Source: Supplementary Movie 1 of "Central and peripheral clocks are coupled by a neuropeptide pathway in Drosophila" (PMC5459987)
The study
The authors ask how the circadian clock in the Drosophila brain communicates with the clock in the prothoracic gland, the gland that makes the steroid hormone ecdysone, to time adult emergence. They test which neuropeptides act on the brain neurons that produce prothoracicotropic hormone (PTTH) and project to that gland.

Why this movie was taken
It tests the peptide sNPF, made by some clock neurons, on PTTH neurons. A brain dissected from a pharate adult (just before emergence) expresses the calcium sensor GCaMP6 in PTTH neurons (green, brighter when calcium rises). It lies in HL3.1 saline under a widefield fluorescence microscope; the paper's measurements were made on the PTTH cell bodies. Control solution (saline with 0.1% DMSO) is bath applied after 300 s and sNPF in the same solution after 1200 s; a label '+ sNPF' appears in the frames. One panel; methods give one image every 2 s; total 1802 s. No clock or scale bar is visible in the frames supplied.

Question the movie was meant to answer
Does the calcium signal in PTTH neurons change after control solution or sNPF is added, and if so how and how soon?

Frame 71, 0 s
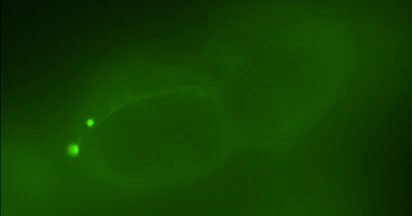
The PTTH neurons are at baseline, before any solution has been added. In other work, the fly brain has been shown to hold two pairs of these lateral neurosecretory cells (PMC5885757), so two per hemisphere, and the two GCaMP6-bright cell bodies here fit one such pair. The lower cell sends out, or lies at the start of, a thin neurite that passes near its partner and arches over a dark, rounded region of brain, probably neuropil, heading presumably toward the midline. The axon endings on the prothoracic gland are not visible.

PTTH released there is known to activate the receptor Torso and drive ecdysone synthesis (PMC3181225), so the activity of these few neurons can carry brain clock time to the gland. Some clock neurons make sNPF, whose receptor can couple to an inhibitory G protein (Go) or a stimulatory one (Gs), depending on the cell (PMC6592559), so either direction of response is possible. Bath application tests whether PTTH neurons respond to it; the control solution tests for effects of fluid addition or DMSO.

Both somata already fluoresce well above the surrounding tissue, and their centres sit at the display limit, so a fall in calcium should be easier to see than a rise. One frame cannot separate resting calcium from sensor abundance or focus, so each cell must serve as its own reference.

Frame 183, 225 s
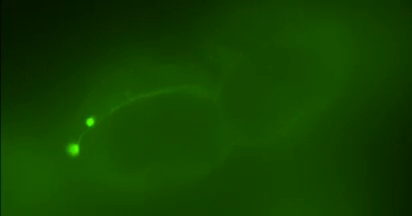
The PTTH neurons stay near their resting calcium level, as expected with no solution added yet. Both cell bodies remain bright, with no clear transient or oscillation at this sampling; spikes lasting a few seconds could be missed. The upper soma looks slightly broader and the shared neurite path more distinct from about the first minute onward, after which both hold roughly steady.

A small rise in calcium could do this, but the borders of the dark, unlabelled brain regions also become crisper, so slight settling of the tissue through the focal plane is the likelier cause. The clearer neurite can now be followed from the lower soma past its partner and along the border of the presumed neuropil, which supports its being a PTTH-neuron process; whether the upper cell's axon joins it is unresolved.

This fairly stable, still bright baseline is what the responses to control solution and then sNPF should be judged against.

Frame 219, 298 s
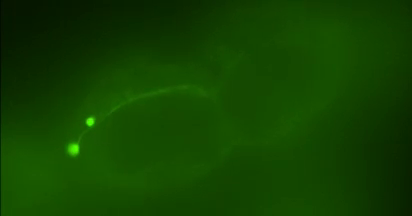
The PTTH neurons reach the end of the baseline still at rest, with no calcium event visible in the last 70 s or so before control solution is due at 300 s. Both somata keep their brightness and size relative to each other, and the neurite arching along the presumed neuropil stays equally traceable; the small differences in its sharpness and in the lower soma's outline are no larger than the flicker between neighbouring frames.

The steadiness suggests that calcium entry and clearance are balanced in these cells, although brief spikes or changes too small for a widefield view could escape notice. It also shows no obvious bleaching or further settling of the tissue, so the slight early shift was probably over before this point. A sustained change in both cell bodies after fluid addition would therefore stand out, provided the surrounding tissue does not change with it.

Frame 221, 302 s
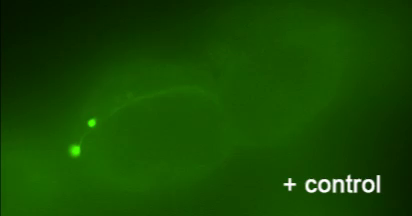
The PTTH neurons meet the control solution with no clear calcium response in the first seconds after it is added. Both somata stay bright and perhaps look slightly tighter, but they shift together by less than a cell diameter, and the neurite fades along its whole arch while the unlabelled neuropil borders soften and the surrounding tissue brightens slightly. Because structures without the sensor's strong signal change too, the added fluid has probably nudged the whole brain sideways and through the focal plane. A fall in axonal calcium could also dim the neurite, but would not blur the neuropil border.

This is the kind of mechanical effect the control is there to expose: neurite brightness is now a poor guide to calcium, and somata need to be followed as they move. Two to four seconds is too short to exclude a slower effect of DMSO or fluid addition, so the next minutes must show whether the somata hold this level.

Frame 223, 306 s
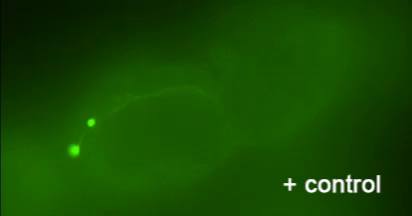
The PTTH neurons still show no calcium response about six seconds after the control solution was added. Both somata keep their brightness and relative size while moving part of the way back toward where they lay before the fluid arrived, and the neurite moves with them, so the brain is probably relaxing after the push. The neurite now looks finer and a little more distinct along part of its arch, but this comes with the tissue shift and fits refocusing better than calcium entering the axon.

The absence of a fast rise or fall suggests that neither the disturbance nor 0.1% DMSO abruptly opens calcium channels or silences these cells, although slower effects remain possible. Because the centres of both somata are at the display limit, a modest rise could be hidden here, whereas a substantial fall should be easier to see.

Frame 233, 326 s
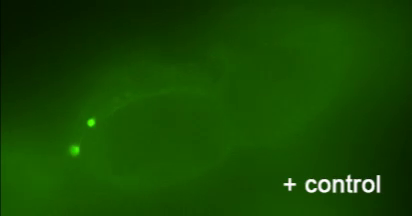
The two PTTH neurons begin to diverge after the control solution: the lower soma loses about a third of its GCaMP6 signal from about 316 to 326 s, while its partner stays bright and compact. The lower cell's centre is no longer uniformly bright, and the neurite fades over the same seconds, both near that soma and along the arch.

A decline in one cell over ten seconds could mean that less calcium is entering the lower neuron, for instance if its resting firing slowed, with pumps then clearing the excess. Focus drift is a weaker but open alternative: the border of the distal neuropil is softer and two somata at different depths would defocus unequally, yet defocus should spread the lower soma's light, and it narrows instead. The upper soma, at the display limit, might also hide a modest fall.

Neither cell shows a rise, so there is still no sign that fluid or DMSO excites them. Whether this dip lasts is not yet known; until it is, a fall in the lower soma alone cannot be taken as a specific response.

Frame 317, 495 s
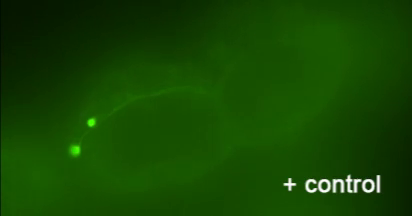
The lower PTTH neuron regains most of its GCaMP6 signal by about 354 s and then holds near that level, so the dip after the control solution was brief. Its partner stays bright and compact throughout, and neither cell shows a lasting rise or fall almost 200 s after fluid addition.

The neurite returns over the same seconds as the lower soma and can again be followed past the upper cell and along the arch. Calcium could have recovered in that one neuron, for instance if its resting firing resumed. But the edge of the unlabelled distal neuropil is also clearer by the end, so the tissue settling back toward focus may contribute. Later wavering in the lower soma and neurite is no larger than the variation between neighbouring frames.

The steady level argues against a strong, sustained effect of saline or 0.1% DMSO, although near-saturated somata could hide a small rise. This plateau, close to the level before the control solution, is a useful reference for sNPF.

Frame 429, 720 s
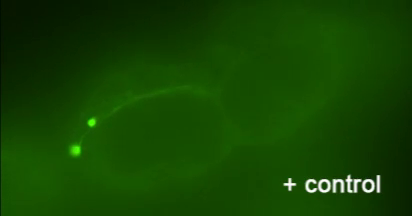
The PTTH neurons hold their resting calcium through a further 225 s in control solution, with both cell bodies as bright and compact at 720 s as at 495 s and no clear transient in either. Seven minutes after the addition, saline with 0.1% DMSO has therefore produced no sustained rise or fall that these somata can show, although near-saturation could still hide a small increase.

The neurite looks somewhat stronger along its arch by 720 s. More calcium in the axon could do this, but the unlabelled neuropil borders also sharpen and neither soma changes with it, so slow refocusing is more likely. The diffuse tissue around the distal neuropil dims slightly, probably from the same drift or from fading autofluorescence, and carries no evidence about PTTH neurons.

The lower cell's earlier dip has not recurred, which fits a passing disturbance better than a lasting effect of the solution.

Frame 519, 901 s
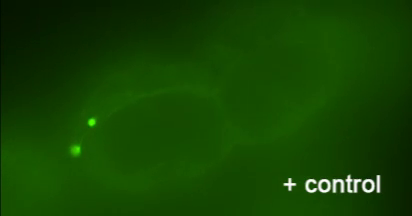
The PTTH neurons part ways late in the control period: ten minutes in, the lower cell wavers while its partner holds. The lower soma loses about a quarter of its signal around 841–852 s, recovers fully by 871 s and is about as dim again at 901 s; the upper cell stays bright and compact, though saturation could hide a small change there.

The neurite fades with the lower soma on both occasions, most obviously along the arch. Slow calcium fluctuation in that one neuron, perhaps from intermittent resting firing, could do this. In the first dip the unlabelled borders soften slightly and the upper soma loses a little too, so a small focus wobble or video compression may contribute; but the lower soma narrows rather than spreads, which defocus alone would not produce. Two dips cannot establish a rhythm.

Such dimming long after the addition makes it less likely that the dip at 326 s was only an effect of fluid arriving. For sNPF, a brief fall in the lower cell alone would not be convincing, whereas a lasting change in both somata would be.

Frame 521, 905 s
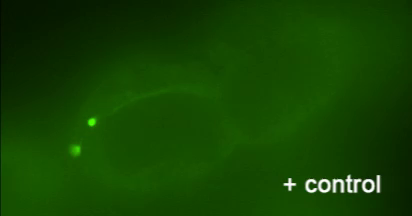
The PTTH neurons show no calcium response over these four seconds in control solution, with sNPF still about five minutes away. The upper soma stays bright and compact, and the lower one stays dim, perhaps slightly dimmer.

The neurite, however, becomes clearly sharper along the arch within about 2 s, while its short stretch beside the lower soma fades. A burst of firing could raise axonal calcium that fast, but it should not dim the stretch nearest the soma, and neither soma brightens, although near-saturation could hide a small rise in the upper one. Video compression redrawing faint detail is the likelier cause, since the lower soma also looks blocky; a small focus change could contribute.

My last note said the neurite fades and returns with the lower soma; here they part, which weakens the case for a shared calcium fluctuation in that cell. Only a sustained change in the somata will be a convincing response to sNPF.

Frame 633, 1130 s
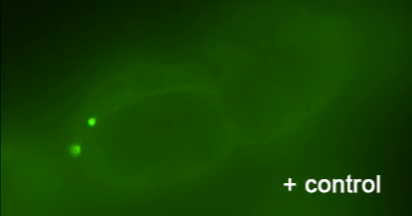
The lower PTTH neuron loses signal far beyond its earlier wavering, while its partner stays bright and compact. The lower soma sinks to roughly half its earlier control level over about 980–1035 s, regains most of it by about 1102 s and dims again from about 1114 s. The upper soma changes little until it narrows slightly near 1120–1130 s. sNPF is still about 70 s away, so this is activity or an artefact of the control period, not a peptide response.

The neurite along the arch follows the lower soma loosely, faint when that cell is dim and clearer near 1090 s. The cell's recovery rules out simple bleaching. Defocus should spread its light over a wider patch, but the soma becomes narrower and loses light overall, and the unlabelled neuropil borders keep their sharpness. A slow fall and return of calcium in that one neuron, perhaps from slowed resting firing, is therefore the likelier cause, although a calcium-insensitive marker would be needed to prove it. Compression might add the short flickers but should not hold a cell dim for a minute.

The two cells of the pair thus need not share their resting activity. A convincing peptide effect must appear in both somata, and be larger and longer than these excursions.

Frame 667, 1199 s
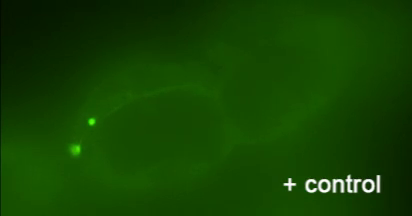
The PTTH neurons end the control period unequal. The lower cell recovers from its dip at 1130 s but averages only about 70% of the level it held during most of the control period, wavering from frame to frame, and is brightest on the side where its neurite leaves. That unevenness probably reflects focus and cell shape rather than a local calcium signal, since it persists with little change. The upper cell is bright and broad again by about 1150 s, then narrows over 1190–1199 s and loses about a fifth of its signal above the surrounding tissue.

This narrowing comes before any visible fluid disturbance, so peptide did not cause it. A similar but smaller one passed within half a minute around 1130 s, so a small calcium fluctuation, focus or compression could each explain it. The neurite along the arch is somewhat clearer after about 1152 s without either soma brightening, so refocusing or compression is likelier there than axonal calcium entry.

Fifteen minutes after saline with 0.1% DMSO, there is still no abrupt, lasting change shared by both cells. The reference for sNPF is therefore a bright upper cell and a partly dimmed lower one, and a loss of about a fifth in either is not enough to count.

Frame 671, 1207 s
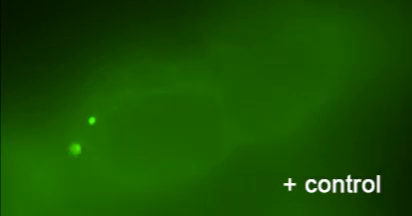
The PTTH neurons show no clear calcium response as the planned time of sNPF addition passes. Between 1201 and 1207 s the upper soma stays bright and compact, and the lower one looks slightly broader without a brighter centre. The label still reads control, so whether peptide has reached the cells is uncertain.

The surrounding tissue, including the unlabelled neuropil, brightens over the same seconds, the neuropil borders blur and the neurite nearly disappears along its arch. Calcium changes confined to the PTTH neurons could not do this. Fluid being added, shifting the brain through the focal plane and altering stray light, probably could, and the control addition produced a similar softening and haze at 302 s.

The lower soma's broadening is therefore better explained by defocus and added background than by calcium entry. Because the raised background adds light to the somata too, any sNPF effect must now be judged as soma signal above the surrounding tissue, once this disturbance settles.

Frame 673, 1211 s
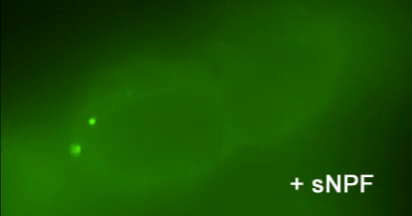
The PTTH neurons enter the labelled sNPF period, which starts at about 1209 s, with a small loss of signal in both cells. Between 1207 and 1211 s each soma looks slightly smaller and loses about 15% of its signal above the surrounding tissue; each keeps a bright centre, and the lower cell loses mainly its soft fringe.

An early fall in calcium, as an inhibitory Gi/o-coupled receptor might produce, could begin this way. Refocusing could also trim the fringes, because the unlabelled neuropil borders sharpen and a faint point of the neurite reappears on the arch; but better focus should make the centres stand out more, and they stand out less. The haze that came with the fluid is still present and, with clipped centres, lowers their contrast too, so one step of this size, no larger than earlier wavering, does not decide.

sNPF must still diffuse into the tissue, bind its receptor and act through G proteins, and GCaMP6 dims only as calcium is cleared, so only a slight change within seconds is expected. A shared decline that continues after the tissue settles would be more telling.

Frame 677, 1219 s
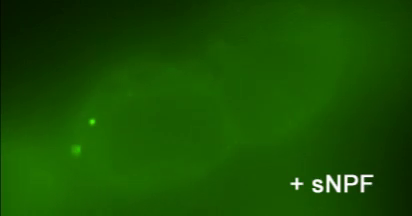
Both PTTH neurons now lose GCaMP6 signal together, the first clear shared fall in the movie, beginning within about 10 s of the sNPF label. The lower soma loses its bright centre by 1215 s and dims further by 1219 s, while the upper soma, bright throughout the control period, becomes smaller and less intense. Compared with 1199 s, the upper cell has lost over 40% of its signal above the surrounding tissue and the lower over half.

The likely cause is falling calcium. sNPF may act through a Gi/o-coupled receptor that opens potassium channels or restrains calcium channels, slowing resting firing while pumps clear calcium. The movie does not show whether it acts on these cells directly or through other neurons.

The neuropil borders soften and the neurite's last point on the arch fades, so defocus may contribute. Yet defocus alone should spread the upper soma's light, not shrink it, and the surrounding tissue dims little. The small shared loss at 1211 s now reads as the probable start of this fall; whether it lasts after the tissue settles will decide.

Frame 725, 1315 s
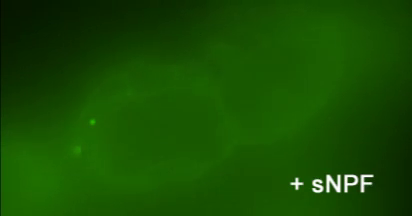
Both PTTH neurons continue to lose calcium after sNPF and then stay low, so this is a sustained, shared fall rather than a passing disturbance. Most of it is over by about 1251 s, roughly 40 s after the label appeared. Both somata then fade more slowly, each losing roughly another 15% of what remains, until by 1315 s the upper is a dim point and the lower barely stands out from the surrounding tissue.

Defocus now explains this poorly: the unlabelled neuropil borders become clearer as the somata dim. That answers the doubt left at 1219 s, although a small contribution from depth in the softer lower cell remains possible. Bleaching should not accelerate just after peptide arrives, and the control solution produced no comparable fall in both cells.

A fast drop with a slow tail would fit calcium entry being reduced, with pumps clearing calcium toward a new balance, probably through Gi/o signalling that holds the neurons less excitable. The neurite is too faint to show whether its calcium falls too, and PTTH release is not measured here.

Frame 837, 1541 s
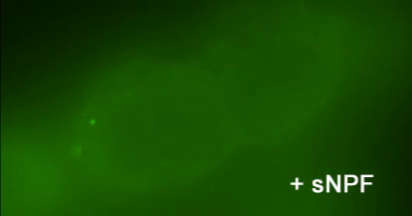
The PTTH neurons remain in their low-calcium state more than five minutes after the sNPF label appeared, with no recovery or rebound in either cell. The upper soma stays a small, dim point and the lower one a faint patch. Nearly all of the fall came in the first minute or so, but a slow tail follows: between 1315 and 1541 s each soma loses roughly another quarter of its small remaining signal, most of it before about 1390 s.

The peptide is still in the bath, so its receptor is probably still engaged, and desensitization, if present, is too weak to restore visible calcium. Continued Gi/o signalling that lowers excitability would fit this. The tail is weaker evidence for it: tissue around the distal neuropil also dims, by about a tenth, but tissue next to the somata hardly does, so part of the fading may be calcium settling further and part bleaching of the sensor.

Without washout or later stimulation, the movie cannot show whether the cells could recover, and lost cell health is not strictly excluded, although the rapid, shared onset after sNPF argues against gradual deterioration.

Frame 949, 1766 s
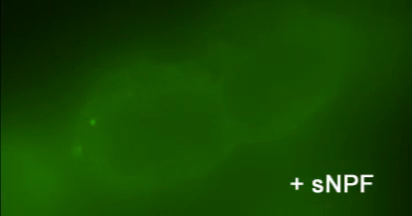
The PTTH neurons stay in the low-calcium state more than nine minutes after the sNPF label appeared, with no recovery, rebound or transient in either cell. The upper soma remains a small, dim point and the lower a faint patch, at most slightly weaker than at 1541 s. The unlabelled tissue around the distal neuropil dims slowly too, so bleaching or focus drift could account for that difference.

Both cells may now be near the sensor's floor, where GCaMP6 keeps a weak glow at low calcium, so any further inhibition would be hard to see. Such persistence fits continued receptor signalling that holds the neurons less excitable. Injured neurons usually take up calcium, and no surge preceded the fall, which makes damage less likely, though leakage of the sensor is not excluded.

The movie's answer so far is no lasting response shared by both cells in control solution, although the lower one wavered and partly dimmed late in that period, then a shared fall within about 10 s of the sNPF label, mostly complete by 40 s and still maintained. It shows one brain, and neither direct action nor reduced PTTH release is tested.

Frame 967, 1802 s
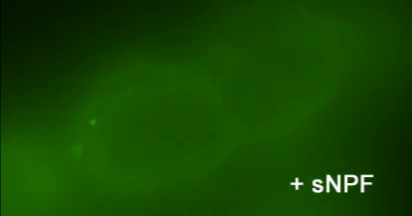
The PTTH neurons end the movie still in their low-calcium state, almost ten minutes after the sNPF label appeared. Over these last 36 s neither soma recovers, fades further or shows a transient: the upper cell stays a small, dim point and the lower a faint patch. The weak spot on the neurite's arch comes and goes only within frame-to-frame flicker.

This steadiness, with the unlabelled tissue also unchanged, suggests that calcium entry and clearance have balanced at a new, lower level, probably held by peptide still acting through its receptor. It also gives no sign of ongoing cell deterioration or sensor leakage, although so short a stretch would miss a slow one. Washout, or a stimulus that raises calcium, would show whether the cells can still respond; blocking synaptic transmission or removing the sNPF receptor from PTTH neurons would test direct action.

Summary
PTTH neurons carry brain signals to the prothoracic gland; in other work, PTTH activates Torso there and promotes ecdysone synthesis (PMC3181225). Here two PTTH cell bodies, probably one hemisphere's pair, begin with a strong GCaMP6 signal, and a neurite arches from them along presumed neuropil. Both hold near rest until control solution arrives at about 300 s. The lower cell then dims by about a third from 316 to 326 s and largely recovers by 354 s. From about 841 s it wavers more deeply, sinking to about half its earlier level at 980–1035 s and partly recovering, while its partner stays bright. Defocus fits the deepest of these falls poorly, so a slow calcium change in that one cell is likelier.

After the sNPF label appears at about 1209 s, both cells lose signal together, clearly by 1219 s and mostly by 1251 s. A slow tail follows, and they stay low to 1802 s without recovery. Reduced calcium entry, with pumps clearing calcium to a new balance, probably explains this. Inhibitory Gi/o signalling is a plausible cause, but neither receptor action, firing nor PTTH release is measured.

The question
The movie answers clearly for this one brain, at the level of direction and timing. Control solution causes no abrupt, lasting change shared by the pair: the lower cell dips at 326 s and averages about 70% of its earlier level by 1150–1199 s, while the upper stays bright until a small narrowing at 1190–1199 s, before any fluid disturbance. After sNPF, calcium signal falls in both somata within about 10 s of the label (1219 s). By 1251 s, about 40 s after it, the upper has lost about 65% and the lower about 75% of the signal seen at 1199 s, and both remain low at 1315 and 1802 s. The fluid disturbance seen at 1207 s and the upper cell's earlier narrowing blur the exact onset, and saturation hides small rises and makes the falls minimum estimates. The movie does not show whether sNPF acts directly, whether the fall reverses, or how consistent it is between brains.

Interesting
First, the inhibition lasts almost ten minutes with peptide still present. The receptor may desensitize little, or a lasting downstream change may hold calcium low. I am confident of the persistence, not its cause; washout, repeated doses and a depolarizing stimulus would test it.

Second, the lower cell falls and recovers on its own before sNPF, most deeply at 980–1035 s, and ends closer to background. It narrows and loses total light as it dims, while unlabelled borders stay sharp, which favours a calcium change over defocus. The pair may therefore differ in resting activity; confidence is moderate for the fall and low for its cause. Volumetric imaging with a calcium-insensitive red reporter, plus paired recordings, could decide.

Third, the neurite, traceable at 0 and 905 s, nearly vanishes as fluid arrives at 1207 s and is not clearly traceable again, even once neuropil borders sharpen. Its early loss is probably defocus and haze; its continued absence might mean that axonal calcium also falls, with low to moderate confidence. Ratiometric imaging of axons and gland terminals, with a PTTH release assay, would test whether inhibition reaches the output.

